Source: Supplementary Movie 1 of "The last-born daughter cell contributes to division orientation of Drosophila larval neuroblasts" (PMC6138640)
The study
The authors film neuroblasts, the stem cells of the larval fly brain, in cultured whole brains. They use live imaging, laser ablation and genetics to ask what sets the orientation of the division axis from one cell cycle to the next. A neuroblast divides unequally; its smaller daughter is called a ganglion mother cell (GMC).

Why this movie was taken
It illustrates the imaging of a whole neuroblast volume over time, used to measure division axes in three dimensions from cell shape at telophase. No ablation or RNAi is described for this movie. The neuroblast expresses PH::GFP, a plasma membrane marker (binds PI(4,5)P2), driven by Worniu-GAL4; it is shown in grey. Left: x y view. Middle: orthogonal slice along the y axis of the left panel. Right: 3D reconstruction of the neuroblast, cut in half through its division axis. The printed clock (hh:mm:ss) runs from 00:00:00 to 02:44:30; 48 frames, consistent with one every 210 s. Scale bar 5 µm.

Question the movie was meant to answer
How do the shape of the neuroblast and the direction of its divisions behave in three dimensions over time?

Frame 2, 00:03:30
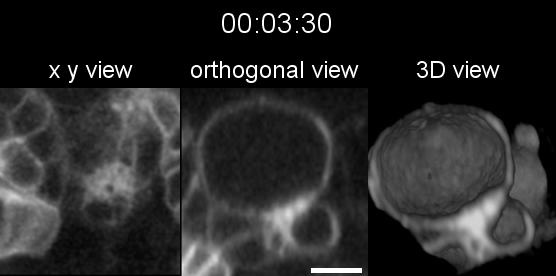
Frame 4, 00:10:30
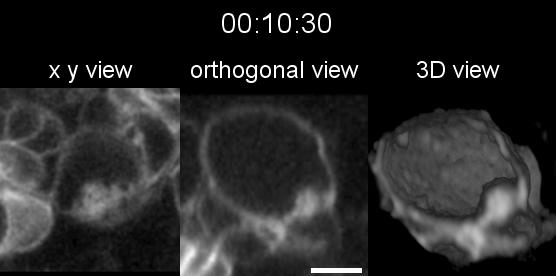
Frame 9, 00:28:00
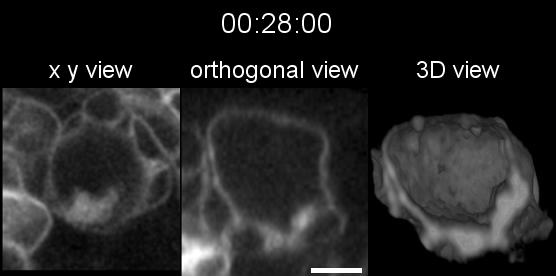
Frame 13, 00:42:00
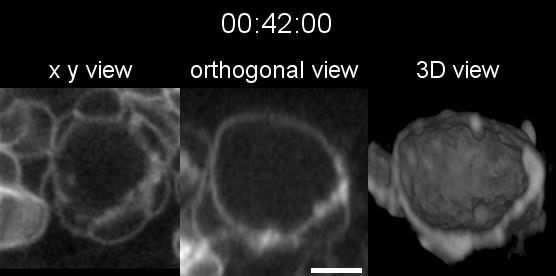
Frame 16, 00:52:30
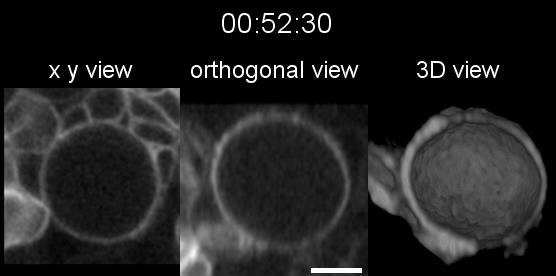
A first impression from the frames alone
A PH::GFP-rich membrane clump is rebuilt at the newest GMC contact after every division and lost at every rounding. Seen: a bright patch bulging into the neuroblast's territory appears within about one or two frames of neck closure in all three cycles (frames 3-4, 19, 42-44). It persists with lobes or fringes and is gone or smooth once the cell is round (frames 15-16, 37-39). It is thicker than a contact and looks brighter than two apposed membranes should; at frame 18 the free GMC membrane is dim while the contact is very bright. At frame 35 a dark cleft lies within it. Inference: it is folded or protruding membrane, possibly a store that is emptied around mitosis. From the approximate diameters, a 12.5 µm sphere becoming 12 and 4.5 µm spheres needs only about 5% more surface, which such a store could supply. PI(4,5)P2 enrichment and endocytosed membrane remain alternatives. The background does not mention this structure.

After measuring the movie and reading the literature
Membrane tuft rebuilt beside each newest daughter cell
In the three unperturbed fly neural stem cells examined, a tuft of membrane formed against the newest daughter after each division and vanished as the cell rounded for the next one, which the source paper already describes.

The first reader saw a bright lump that returns where a neuroblast touches its newest daughter after each division and goes when the cell rounds. The pixels agree: it forms after 3 of 3 divisions and is lost at 2 of 2 roundings in this cell. With Movies 8 and 2, that is 6 of 6 divisions and 5 of 5 roundings in three unperturbed cells. I claim no wider group from my own counts.

In the orthogonal panel the bright zone is 3-4 µm thick in most of the first interphase, up to about 5 in the second and 6 in the third, and 0.6-0.8 µm in the first round cell. Several numbers are less clean. In the second round cell 2.2-2.8 µm remains, apparently smooth apposed membranes; the open-neck frame 17 also reads high; and in Movie 8 the round-cell values overlap a small late tuft. There the loss rests on the pictures. The lump appears in frames 2, 18 and 41, earlier than the reader listed.

The best explanation is the authors' own: tubular, actin-rich plasma membrane extensions around the midbody. They report the place, the 5-minute onset, persistence and loss, with PH and with Rap1::GFP, which is not a lipid sensor. Fig. 4 shows the time course and the cycle, Fig. 5d draws it, Movie 8 resolves it, Supplementary Fig. 3a arrows it, and Fig. 2d shows it persisting after daughter ablation. Which cell owns every tubule, and what the tuft does, are untested; the authors told reviewers they had no evidence so far that it matters.

The reader's further idea, a membrane store emptied for division, needs a full-stack budget that cannot be made from this file. I ran a partial test: the opposite membrane brightens at rounding in 4 of 4 mitoses in two cells and dims after division. That fits transfer, but in the second cycle of this movie the brightening starts while the tuft is still full size, and mitotic apical accumulation of this probe is already published, in a paper that argues against apical protrusions being an important reservoir. The tuft also goes some 10-18 minutes before cleavage, when rounding lowers the need for surface (inference). I lowered the store's probability accordingly. A 2023 paper on a consumed reservoir is cited there but could not be read.

So the observation is real and repeats, and the source paper already reports it. Only a thickness trace is added.

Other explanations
(1) PI(4,5)P2 enrichment on a flat contact. Against: Rap1::GFP shows the structure too; Movie 8 resolves lobes. Enrichment may add brightness. As sole cause about 2%.

(2) Endocytic vesicles. Against: attached to the interface, actin-rich; the PH probe is reported not to label internal membranes in neuroblasts. For: free spots inside the outline in Movie 8, which could be vesicles or cut tubules. As main identity about 3%.

(3) Tilted contact or z blur. Against: 0.6-0.8 µm in the first round cell in the same panel; clump also in xy views. For: inflates thickness. Under 1% as sole cause.

(4) Part of the tuft belongs to the GMC. For: progeny filopodia along the neuroblast are reported. Against: the paper draws it in the NB, but without a two-colour test. About 20% for a contribution; compatible with the best explanation.

(5) Membrane store that flows elsewhere for division. Tested in part. For: the top membrane, background-subtracted, rises at rounding in 4 of 4 mitoses in two cells and falls after division (main: 27 at frame 13 to 46 at 16, back to 25 at 20; 23 at 30 to 58 at 40, back to 28 at 44; Movie 8: 73 to 144, frames 10-13; 68 to 143, frames 41-46). Against: in main cycle 2 the rise has begun by frames 33-34 (37-40) while the tuft is still 4.75 µm, so it precedes the loss; and mitotic apical PH accumulation is already reported as such. Timing alone cannot show transfer. About 12% that the tuft contributes materially.

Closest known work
Nearest: PMC6138640 (source, opened): same structure, marker, timing and cycle. Left over: only a thickness trace and the untested store idea.

PMC8174105 (LaFoya and Prehoda 2021, passages opened): neuroblast membrane features and progeny contacts move apically in prophase and back in anaphase. Same membrane cycle; in the passages read, no last-born GMC tuft singled out.

PMC10331462 (SCAR/Arp2/3, 2023, passages opened): PH::GFP rises apically in mitosis, apical protrusions vanish with anaphase expansion; argues these protrusions are not a functionally important reservoir. Covers the top-membrane rise I measured; different pole and phase from the tuft.

LaFoya and Prehoda 2023, Dev Cell, on a consumed polarized membrane reservoir: seen only as a reference, not found in search, not read.

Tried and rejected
Connected-area segmentation leaked; rejected. Whole-panel bright-pixel counts do not isolate the clump. The first top-membrane integral was affected by contour leaks and baseline drift; replaced by background-subtracted peaks with a tighter contour, which kept the rise but showed it starting before tuft loss in cycle 2. Movie 8 frames 6-10 top values are affected by neighbouring cells. Tuft-to-surface budget rejected: display-scaled single slices. Brightness comparison between cycles rejected: rising baseline. Movie 4 not counted (noise, ablation); Movie 10 not used for size (one RNAi cell).

